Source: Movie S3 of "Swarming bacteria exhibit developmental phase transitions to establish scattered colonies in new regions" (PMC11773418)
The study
The authors grow Capnocytophaga ochracea, an anaerobic bacterium of the human mouth that glides over surfaces using the type 9 secretion system, on agar plates. They film its collective surface movement, measure local velocities by particle image velocimetry, and compare the patterns with an agent-based simulation.

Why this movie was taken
It is the third example timelapse of wild-type C. ochracea (ATCC 27872) on Trypticase Soy-yeast extract-hemin plates with 1% agar, no blood. A 5 µl drop of cell suspension was spotted on the plate, dried, and kept at 37°C in a humidified anaerobic box fixed to a stereoscope. Single panel, greyscale, no fluorescent marker; the authors use pixel intensity as a measure of cell density. The dark corners are outside the evenly lit field. Images were taken every 5 min; the printed clock runs from 24 hr to 48 hr, which we take as time after inoculation. No scale bar is shown in the frames supplied.

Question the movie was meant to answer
How does the bacterial population spread over the agar surface with time, and what spatial patterns, if any, does it form?

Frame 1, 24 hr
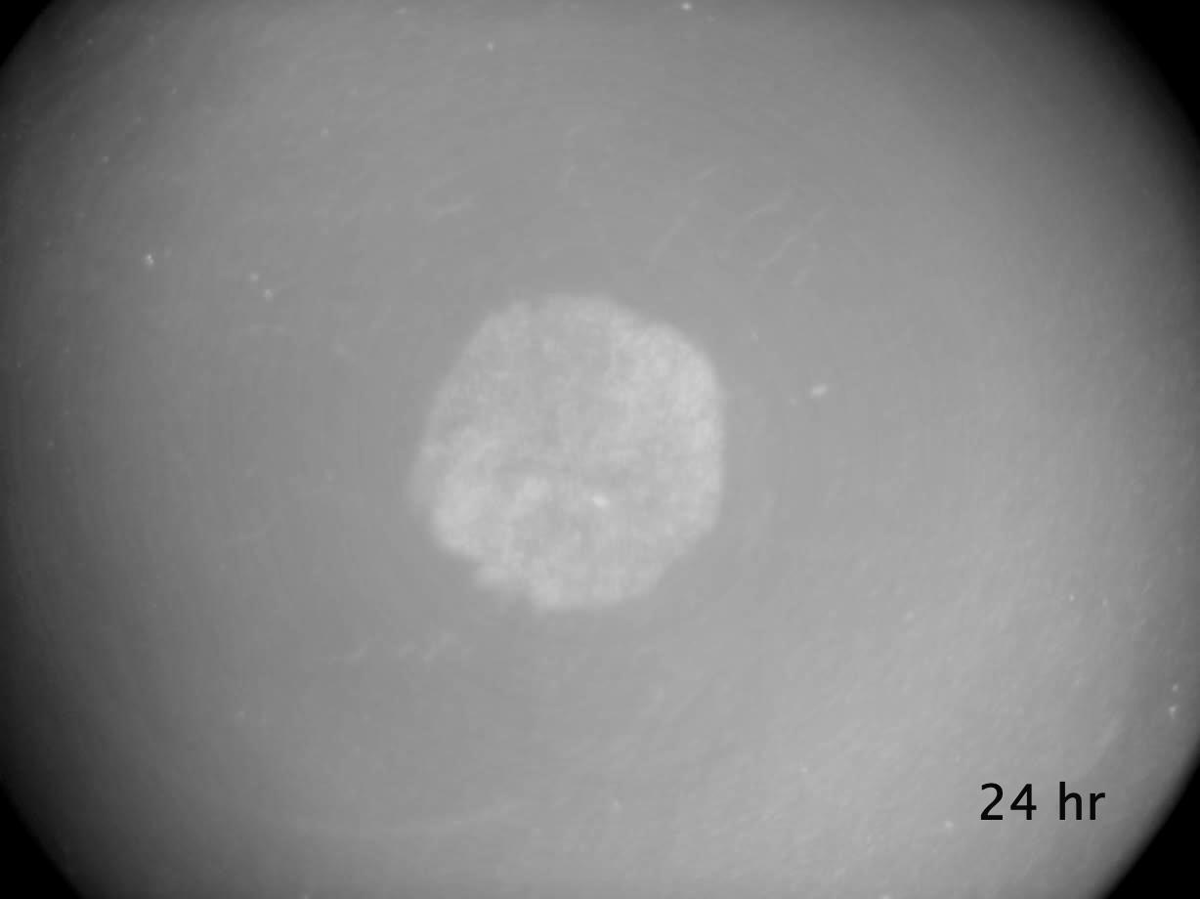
*Capnocytophaga ochracea* is a slender, rod-shaped oral anaerobe that has no flagella and crosses surfaces by gliding; mutants that lack the type 9 secretion system do not move (PMC9127263). In related gliding Bacteroidota, a rotary motor of that system, powered by the proton motive force, is thought to drive a belt carrying SprB-like adhesins along the cell surface; adhesins that grip the substrate push the cell forward. The same system secretes those adhesins. A rod does not need neighbours to move: single *Flavobacterium johnsoniae* cells glide on glass at about 1.7 µm per second (PMC8986121). Where rods are dense, contact can align them, so that they move as coherent streams. On this soft, blood-free agar, the experiment asks how growth and gliding together carry the population outward, and whether its motion organises cell density into patterns.

At 24 hr the main population is still a compact, roughly round patch, probably close to the footprint of the dried drop. Its density is already uneven: cells are packed more heavily along parts of the margin and in patches inside, which could reflect drying, local growth or early movement. The edge is mostly sharp and gently lobed, with a ragged, thinner fringe on one side. No continuous swarm covers the surrounding agar, but faint short streaks lie out to about one patch radius beyond the margin. They could be sparse groups of cells or surface texture; a single frame cannot tell these apart, nor show whether cells inside are gliding.

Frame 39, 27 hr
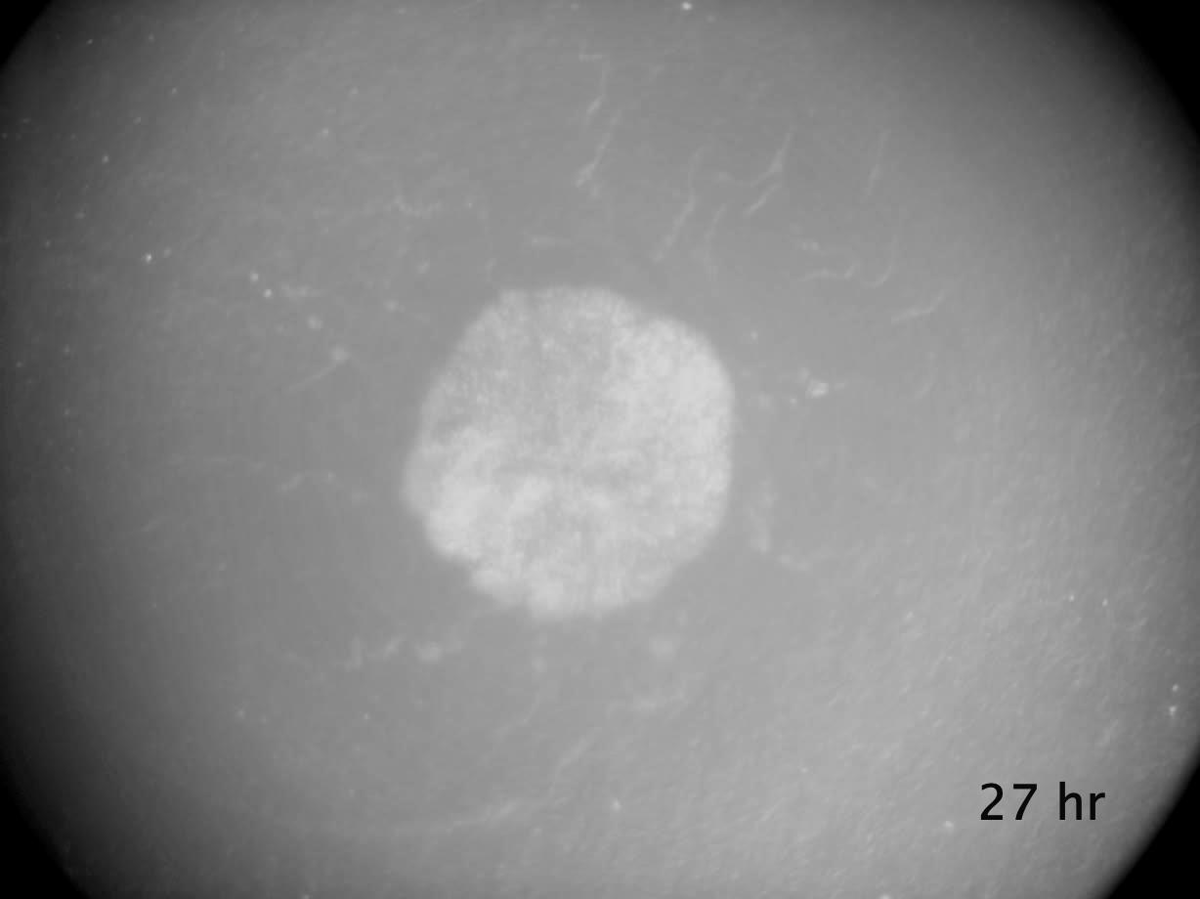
The population is doing two things at once: the main patch thickens with only a slow margin, while thin groups outside it are already moving outward. The patch becomes steadily denser, most clearly along the heavily packed flanks, and its diameter grows by about 5-6% over three hours with the lobed outline kept. Growth and division pushing against neighbours could explain this slow advance, perhaps with gliding at the edge.

Outside the patch, streaks and small spots strengthen and multiply. Some hold their place, but others lengthen, bend or change position within an hour or so, which marks them as living material. On one flank, a faint curved streak about a patch radius beyond the margin travels outward by some 5% of the patch diameter each hour, several times faster than the margin itself. Growth in place cannot carry a streak that way, so its cells are probably gliding together as a band. The band still moves far more slowly than single gliding cells do in related species, so its cells probably turn, reverse or circulate much of the time. Sparse cells multiplying until they become visible would add to the brightening. How cells first reached this distance is not shown.

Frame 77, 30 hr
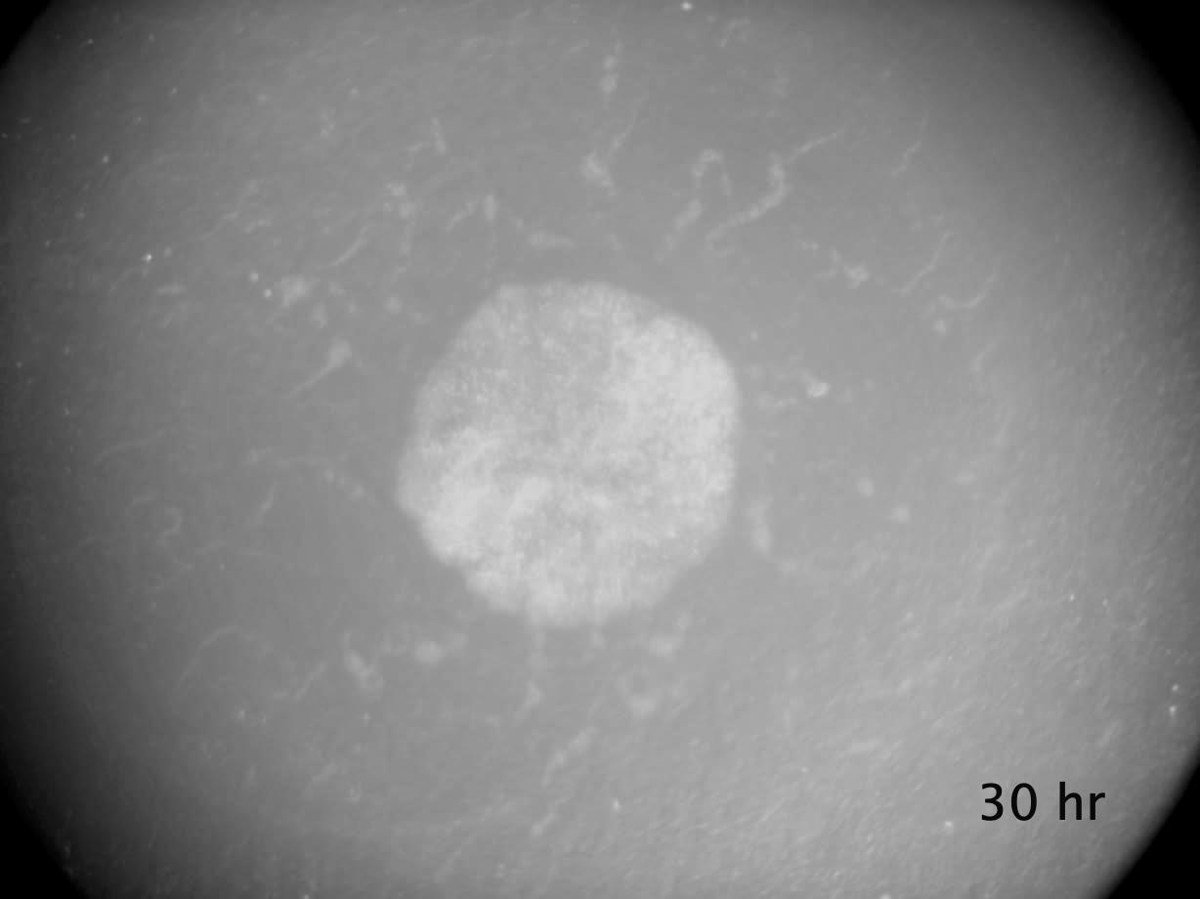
The outlying material behaves like groups of gliding cells, while the main patch lags behind. Beyond the margin, several streaks thicken, lengthen and bend: one pair becomes a hooked loop beside a winding band. Other streaks condense into compact spots, and a small ring-like cluster appears on another side of the patch. Farther out, a thin ring closes at about 28.5 hr and has broken up again within an hour or so. The curved streak on one flank keeps sweeping outward, still by about 4-5% of the patch diameter per hour. Fixed agar grooves or moisture alone explain such motion poorly.

Probably, rods multiply until neighbours touch and align, then glide as curved bands and streams; cells that follow one another around a bend could close into loops or pile into spots. I cannot resolve individual cells or their direction of travel along a band.

The patch widens by only about 2-3% and stops becoming visibly denser from about 28 hr, although brightness may saturate in a thick layer. A faint strand between one margin and a nearby cluster has become clearer and might be an early outward stream, or growth along existing cells. The leading cells spread as separate moving bands, with no continuous front.

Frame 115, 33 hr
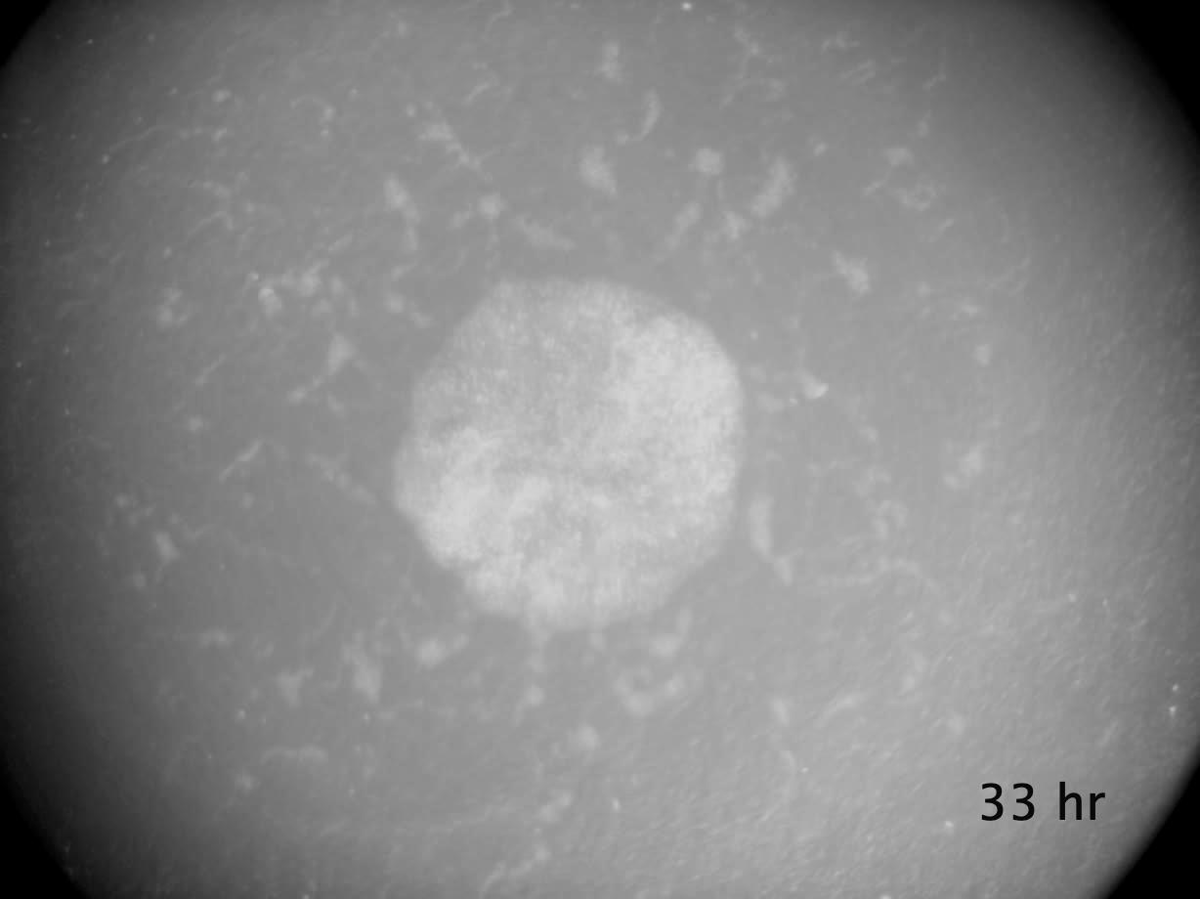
The outlying populations nearer the patch are gathering from long, thin streams into shorter, thicker aggregates. The hooked stream loses its continuous bend over one to two hours, leaving a dense spot at its crest and smaller clumps along its legs, while the winding band beside it loses its long tails and becomes a short, broad patch. Such rearrangement is hard to explain by growth alone. Gliding cells probably collect where streams bend or meet, then slow as crowding increases; tails thinning below detection while the dense parts grow could add to the effect.

Farther from the patch, thin curved bands stay mobile. The one on the flank keeps travelling outward, now slightly more slowly, and other streaks and small clusters become visible around it on several sides. Some of these are probably cells carried there by moving bands, others sparse cells multiplying until they show. The ring-like cluster has opened into a lobed arc, so loops here need not be stable.

The main patch widens only about 1%, and the strand at its margin has not grown into an outward stream, weakening that earlier possibility. Spread is therefore led by the separate bands, not by the patch edge.

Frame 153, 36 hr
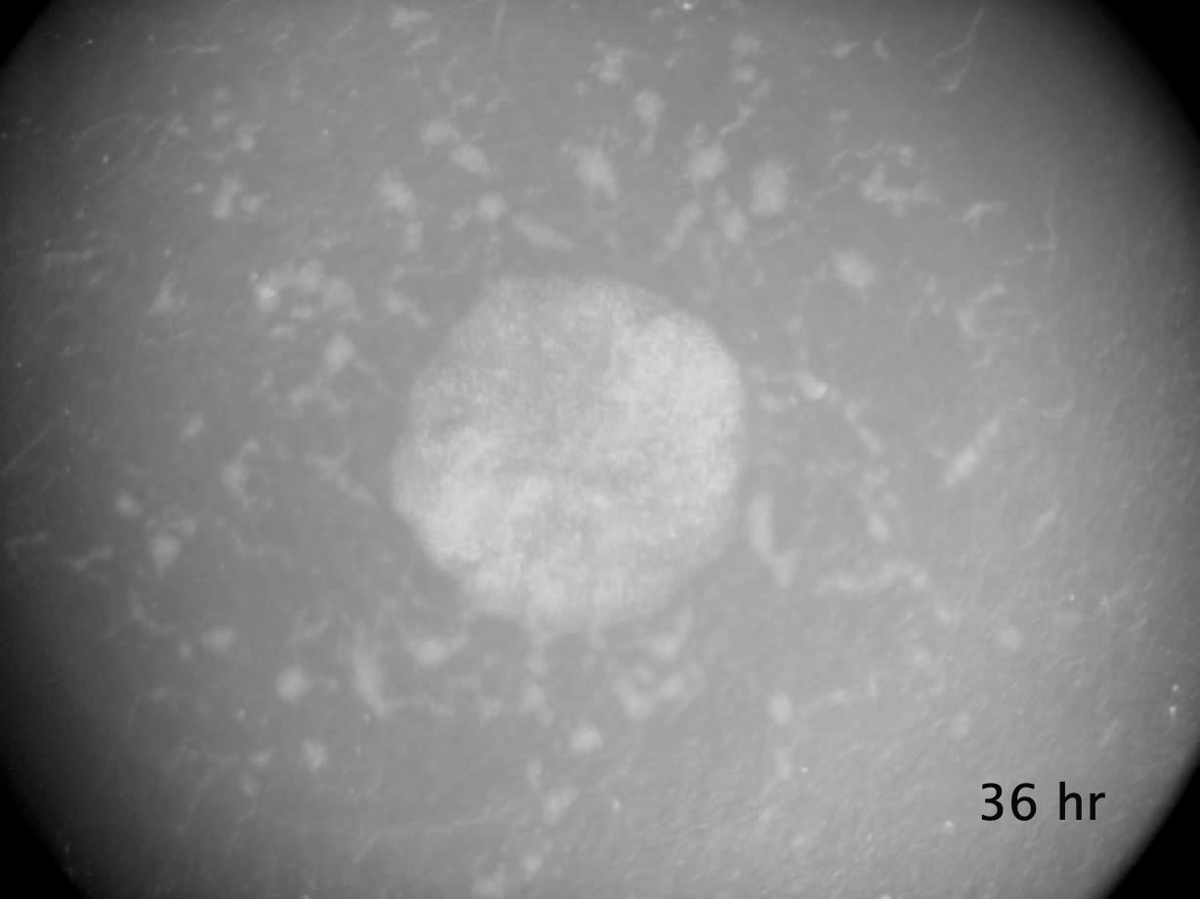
The outlying population is splitting into two states: many aggregates nearer the patch hold their place and grow denser, while groups farther out still reshape within an hour or so. Near the patch, a curved band contracts into a compact block and a streak resolves into rounded spots, whereas several neighbouring clumps barely move. Farther out, a small ring opens into a branched arc early in the interval, and an irregular clump stretches into a straight spindle, mostly by about 35 hr. My earlier picture of streams gathering into aggregates was therefore too one-way: packed cells can also draw out again, probably when gliding rods align along a shared axis.

Thin wavy streaks keep appearing toward the edge of the field. Some are bands that continue to sweep outward, and others swing sideways or back toward the patch, so the motion is not purely radial; sparse cells reaching a visible density probably add more. The inner groups may have settled because they are older and more crowded, or because nutrients or surface moisture differ there; the movie cannot separate these. The main patch widens by at most 1%, so the spread comes from the outlying bands and groups, without a continuous front.

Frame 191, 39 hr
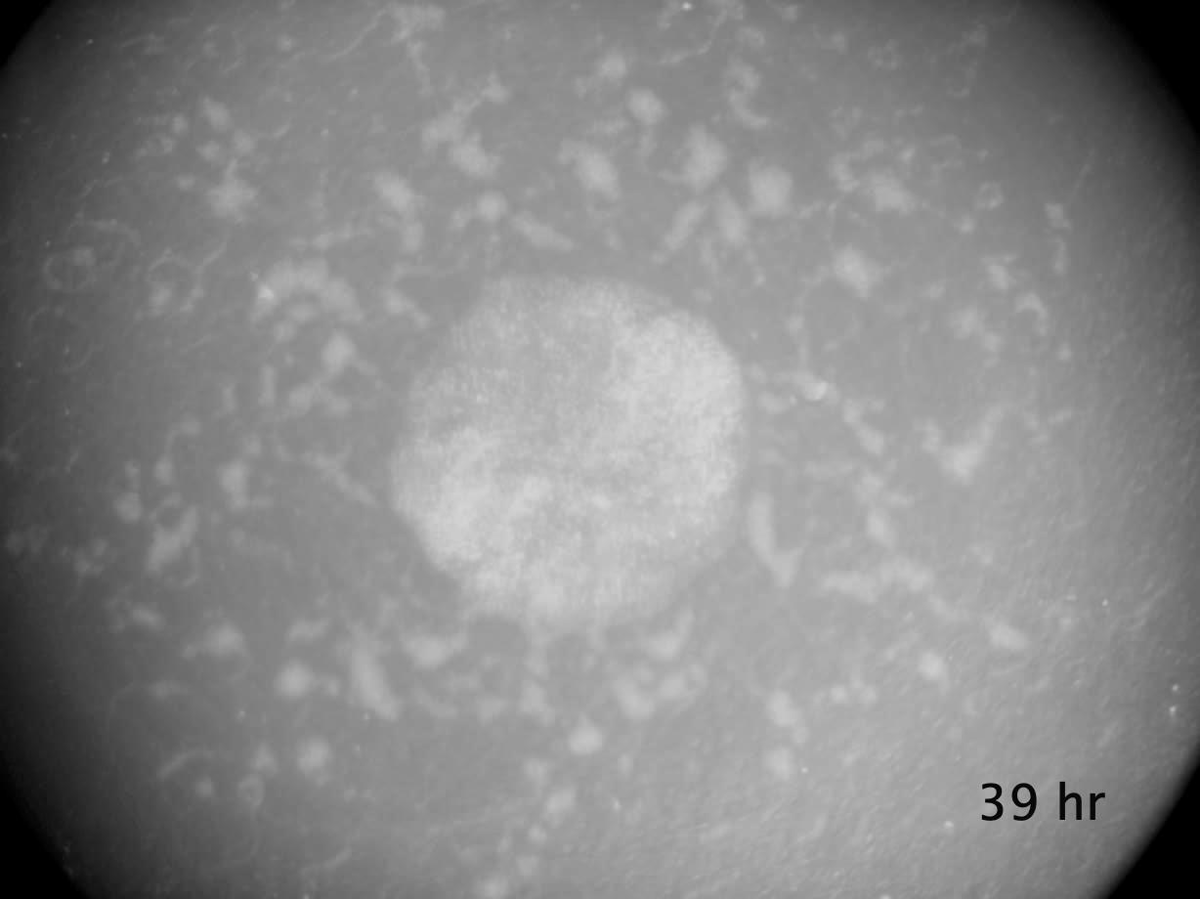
The outlying groups farther out are now repeating what the inner ones did earlier: thin streams break up or condense into compact aggregates, while the inner clumps mostly stay put and thicken. Beyond one side of the patch, a faint curved streak gathers into dense spots by about 38-39 hr. The straight spindle I described earlier thickens at its inward end, then gains a side arm and becomes a V, so its aligned state was temporary. This outward sequence fits local density setting the behaviour, although nutrients or moisture could still contribute.

Toward the edge of the field, several small loops appear, one encircling a central spot. Beside another dense clump, a thin loop roughly doubles its width in under three hours and comes to enclose the clump, so cells in it are moving outward from a centre and not only thickening in place. In the related *C. gingivalis*, dense swarms move in circles, and new circles spread from the edge of an older one (PMC10434198). These widening loops may likewise be cells circulating along a curved path, but I cannot see rotation. Elsewhere a faint band still sweeps outward, more slowly than the first ones. The main patch shows no measurable widening, so the population spreads as separate bands and locally organised groups.

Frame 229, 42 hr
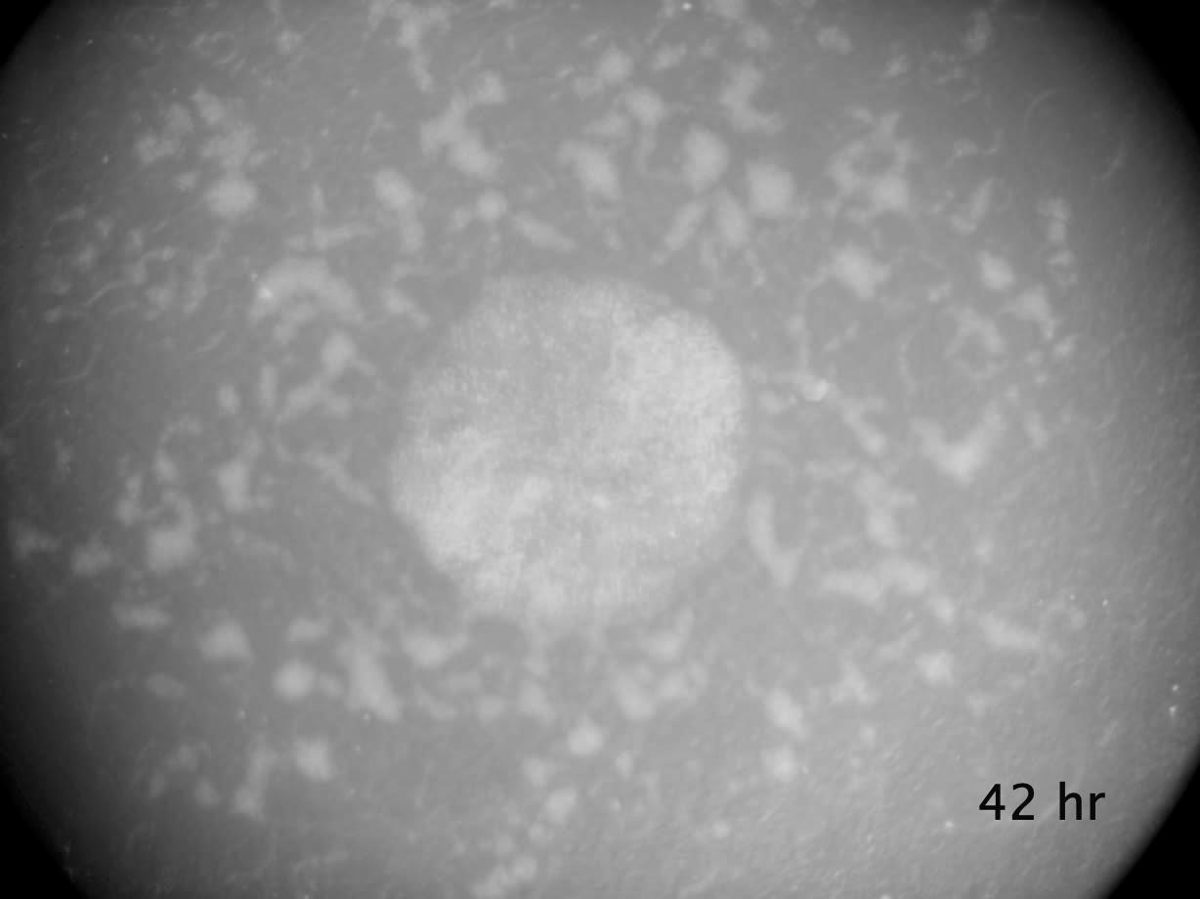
The moving part of the population keeps shifting outward, and the zone of settled aggregates widens behind it. Next to the main patch, the clumps hold their positions and outlines, changing little beyond some thickening. Farther out, groups still rearrange: a row of beads merges into a three-armed clump, a compact spot draws out into a bar, and an elongated streak gathers into a dense block.

At the edge of the field, a short faint arc spreads into a thin half-circle roughly a fifth as wide as the main patch, moving outward on its curved side. Such a smooth, advancing curve fits a band of gliding cells better than growth in place. The loop around a central spot breaks into short wavy streaks by about 41 hr, so widening loops do not last. Elsewhere, thick neighbouring clumps link into a closed ring around a sparse centre. Rings here may therefore arise in two ways, from thin moving curves or from aggregates joining; the second needs no rotating vortex.

Crowding probably slows gliding in the inner clumps, although depleted nutrients or a drier surface would look similar. The main patch again shows no measurable widening.

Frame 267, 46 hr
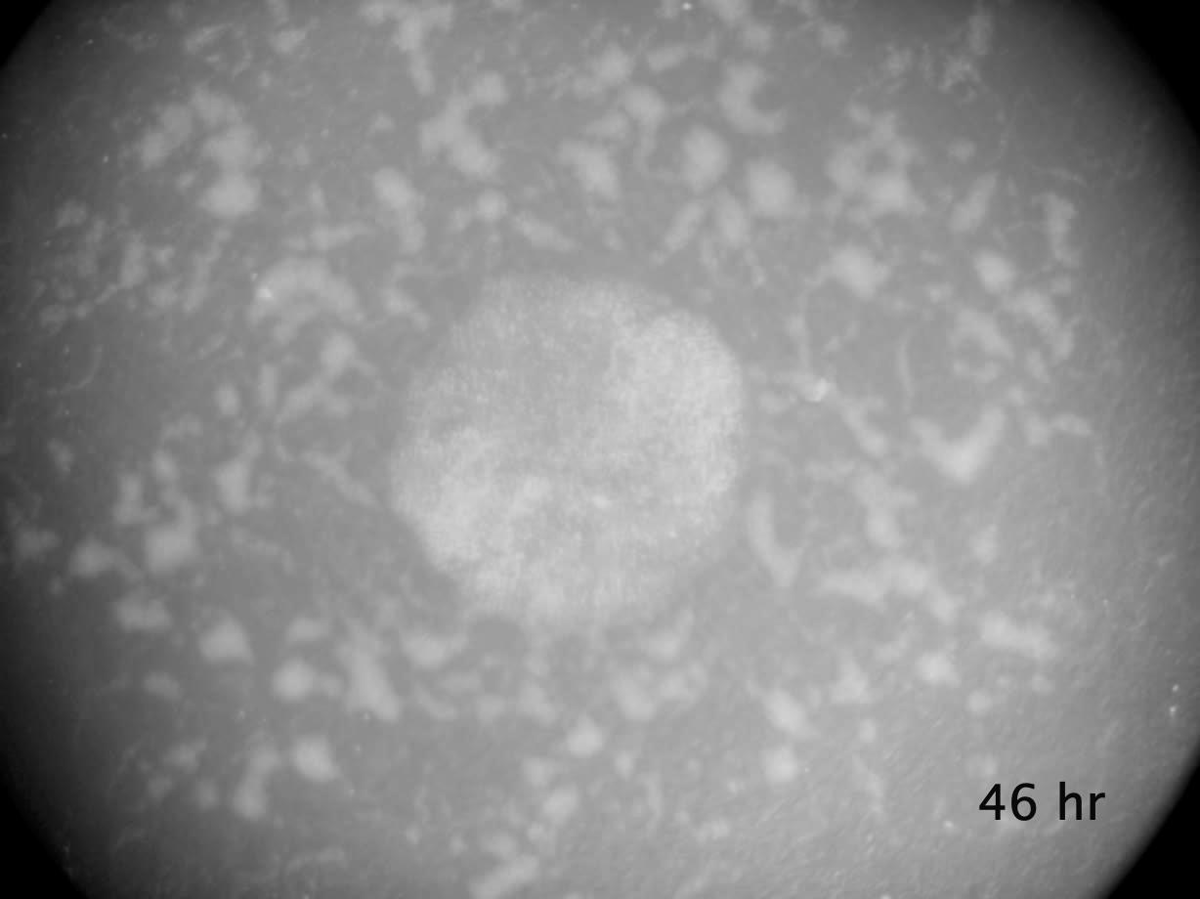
The settled state now reaches most of the colonised agar, while the last thin bands still move at its outer edge. Clumps near the main patch keep their shapes and spacing for four hours with only slight thickening, and the V-shaped aggregate, which formed from a spindle, now holds its outline too. Neighbouring clumps there are not steadily fusing into larger ones, so the pattern looks arrested, probably because packed rods block one another's gliding; slower growth or a drier surface could add to this.

The half-circle at the field edge goes on widening and nearly closes into a thin ring about a quarter as wide as the main patch by 43-44 hr. Its outline then thins and breaks as it meets neighbouring streaks. Cells there probably moved as a connected band that could not hold together as it lengthened or ran into denser groups.

Other outer groups condense: an open, branched group fills into a compact block, an irregular clump beside it straightens into a bar, and wavy streaks on the opposite side gather into thicker bands. The ring built from linked clumps instead stays in place and thickens inward, narrowing its sparse centre, which fits crowding or growth. Fresh tangled streaks appear near the field edge. The main patch shows no measurable widening.

